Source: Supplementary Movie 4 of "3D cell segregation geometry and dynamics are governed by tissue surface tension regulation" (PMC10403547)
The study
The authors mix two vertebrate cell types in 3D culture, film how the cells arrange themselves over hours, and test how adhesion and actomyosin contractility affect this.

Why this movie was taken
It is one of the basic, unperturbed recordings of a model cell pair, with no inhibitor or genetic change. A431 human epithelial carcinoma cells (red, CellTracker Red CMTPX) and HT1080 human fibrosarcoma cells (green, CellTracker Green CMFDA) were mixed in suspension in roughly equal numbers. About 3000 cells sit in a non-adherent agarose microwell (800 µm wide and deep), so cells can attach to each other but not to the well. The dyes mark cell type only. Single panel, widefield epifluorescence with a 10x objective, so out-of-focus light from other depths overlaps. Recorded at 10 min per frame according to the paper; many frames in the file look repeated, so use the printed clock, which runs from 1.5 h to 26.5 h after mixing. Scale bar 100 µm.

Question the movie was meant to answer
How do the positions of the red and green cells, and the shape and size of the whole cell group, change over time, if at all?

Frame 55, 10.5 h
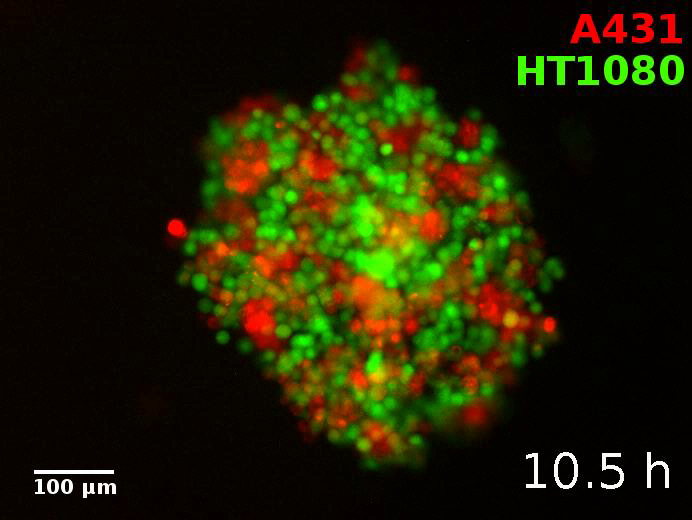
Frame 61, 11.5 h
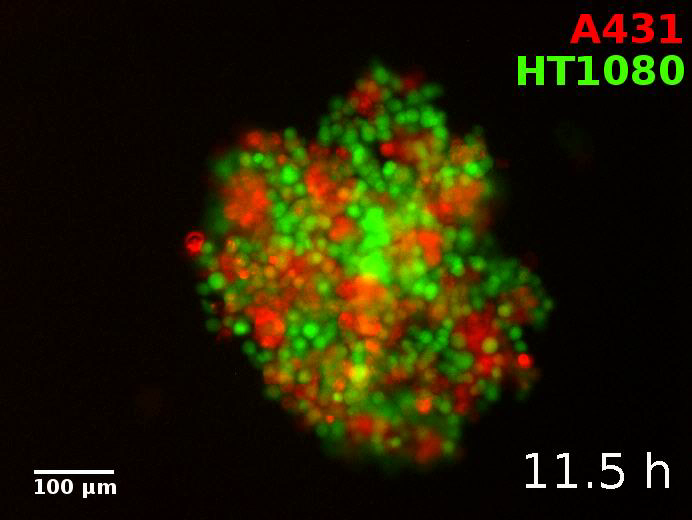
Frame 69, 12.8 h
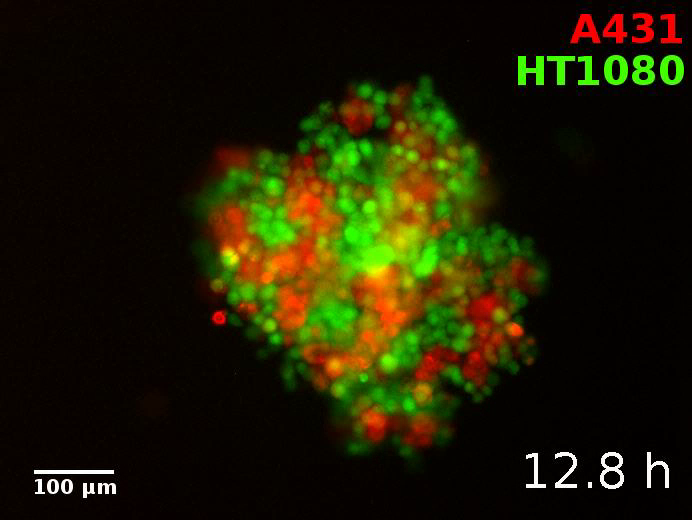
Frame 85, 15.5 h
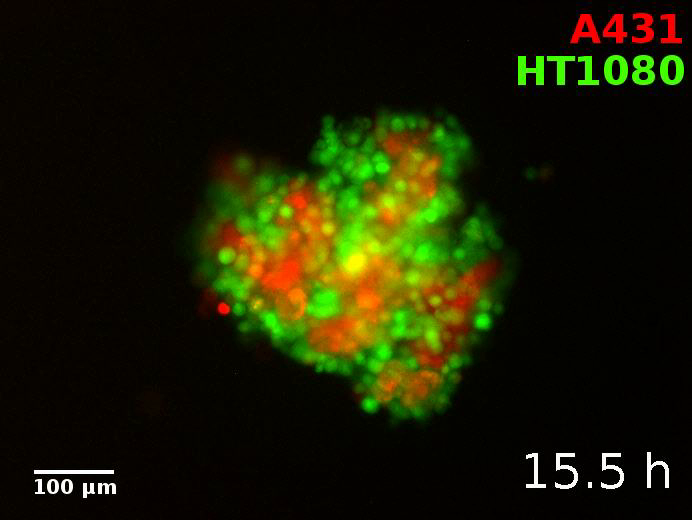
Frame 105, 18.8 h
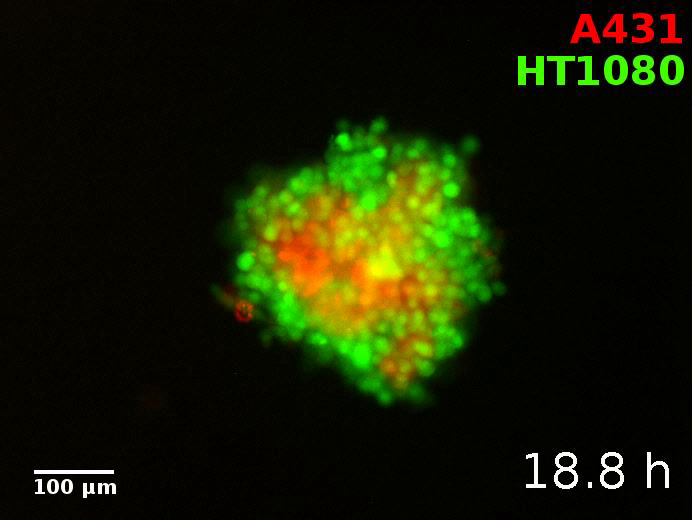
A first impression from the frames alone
The aggregate breaks into lobes that mostly contain their own A431 cluster, then the lobes fuse: sorting may be hierarchical. A nearly round group at 8 h becomes deeply notched from 11 to 15.5 h and compact again by about 18 h, so rounding is not monotonic. At 14.3-15.5 h the upper-left, top, right and lower lobes each contain A431 patches, and HT1080 cells border several of them before one common shell exists. Inference: A431 clusters may act as local contraction centres, with notches opening through weaker HT1080-rich tissue. Small core-shell units would then merge, instead of one domain coarsening gradually. Tilt and folding could exaggerate the notches.

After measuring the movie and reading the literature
Mixed cell ball becomes lobed, then rounds up
In the three mixed groups of two human cancer cell types that were measured, the shrinking group became notched for some hours and then less so; why this happens is untested, and nothing shows that each lobe is a separate sorted unit or that clusters of one type pull the notches open.

What cannot be decided comes first. The cause of the lobes is untested: there is no HT1080-alone movie among those listed, no series of mixing ratios, and widefield frames cannot show whether each lobe has a closed shell. My direct test of local contraction, optical flow, failed its own realistic control and counts neither way.

What is seen: the mixed group shrinks, is nearly round at 8-9 h, becomes notched, and is compact by 17.5 h. Solidity dips and recovers at three thresholds. The deepest notch grows from about 40 to 60 µm, from 0.16 to 0.32 of the radius, and returns to 0.16. The loose early rim was also ragged, and the group never splits, so 'breaks into lobes' overstates it.

All three A431/HT1080 aggregates measured without ROCK inhibitor become lobed: Movies 4, 10 and 11. Movie 11 stays irregular. The A431-control-alone aggregate in Movie 9 grows smoother instead; the second A431 line there has one early ragged time point. A 3D reconstruction that looks like the same aggregate shows projecting lobes, which argues against tilt alone, but I could not prove identity, and blurred lobes show some folding.

A431 patches sit in the lobes, but their number depends on the cut: at 14.2 h, five pieces with 79% of the area in one, or nine with the largest at 32-41%. HT1080 does gather at the surface while the group is lobed; the A431 fraction of the outer layer falls from 0.51 to 0.33 between 11 and 15 h. That supports enveloping before rounding, not separate core-shell units.

If A431 clusters pulled notches open, notch bases should be A431-poor. In Movie 4 they are slightly so in 10 of 11 frames, none passing a shift test; Movies 10 and 11 show no such trend. Movie 11, with A431 myosin assembly inhibited, is lobed at least as deeply, and its notches peak near 14 h, before mean cluster size clearly rises in Fig. 5c. This speaks against both A431 contraction and domain growth as necessary causes, though it is one aggregate.

The source paper describes domains that coalesce and fuse; the figures opened show early and late states and cluster size, not outline shape. Coalescence is well known. What is left is an undescribed shape transient, most simply uneven compaction of a mixed sheet.

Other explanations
1. A431 clusters are contraction centres and notches open through HT1080-rich tissue (first reader), about 15%.
Its needed test, local contraction against A431 density, failed its control: imposed contraction was recovered (r = -0.86 to -0.91) only without random motion, and lost with 3 px random motion (r = -0.01 to -0.18).
For: Movie 4 notch bases slightly A431-poor; the sharp notches near 240 and 345 degrees are green on the kymograph; flow divergence weakly negative at 15.7-18 h (partial r = -0.129 +/- 0.046), not interpretable.
Against: no trend in Movies 10 and 11 (r -0.10 to 0.20); Movie 11, with A431 myosin assembly inhibited, is lobed at least as deeply (0.39). One aggregate of another clone with normal HT1080 cells, so not decisive.
2. Hierarchical sorting: each lobe a core-shell unit that fuses later, about 15%.
Its needed test, a closed HT1080 shell per lobe in 3D, cannot be run on widefield frames.
For: several dense A431 patches under strict cuts; early HT1080 border.
Against: lobes never separate; A431-rich area largely connected under looser cuts. In Movie 11 notches peak near 14 h, before the mean cluster size in Fig. 5c clearly rises after about 20 h, so lobing does not need large domains there.
3. Tilt, folding or focus only, about 10%.
For: the upper-left lobe blurs at 15 h; Movie 10's left lobe is out of focus.
Against: notches stay in place for hours; Movie 7 control in 3D shows projecting lobes at the same clock times, if it is the same aggregate, which is unproven.

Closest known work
PMC10403547 (opened, source paper): nearest. Same cells; reports domain coalescence and delayed fusion of several inner A431 clusters. Left as new: only the transient notched outline, not described in the passages read.
PMC8389523 (opened in passages): simulated sorting in medium by diffusion and coalescence of domains, with entangled clusters in even mixtures. Same as to merging clusters; the passages read do not describe a lobed outline.
PMC8129100 (opened in passages): neuron/astrocyte 3D cultures contract and hold several neuronal clusters under an astrocyte layer. Differs in cells, adhered slit geometry and lasting multi-cluster state.
Not opened, search result only: PMC3280994 (collective motion speeds segregation), PMC7387529 (fusion of pre-made spheroids), PMC7788919 (changing sorting patterns in stem-cell aggregates). The literature search was limited to 10 queries, so absence is weakly supported.

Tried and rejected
- Outline radius versus rim A431 fraction: not significant at any time; r 0.31-0.37 at 18.5-19.8 h, p 0.24-0.32.
- Notch depth versus A431 fraction along the rim: weakly negative in all 11 Movie 4 frames, none significant; mixed sign in Movies 10 and 11. Frames are not independent.
- Optical flow: control failed with realistic motion; inconclusive.
- Outline match of Movie 7 control to Movie 4: inconclusive (best rank 7 of 72 rotations); resemblance by eye only.
- Scale in a check: I used 0.70 px/µm for all right-hand panels, but the bar is 59 px in Movies 10 and 11 (69 px in Movie 9), so absolute µm for 10 and 11 are about 16% too small. Relative depths are unaffected except slightly through smoothing.
- Movie 10 frames mostly repeat, changing about every 16th frame at the start, which limits timing.
- Not run, no calls left: notch-depth threshold series and a last reading of the paper's Methods.

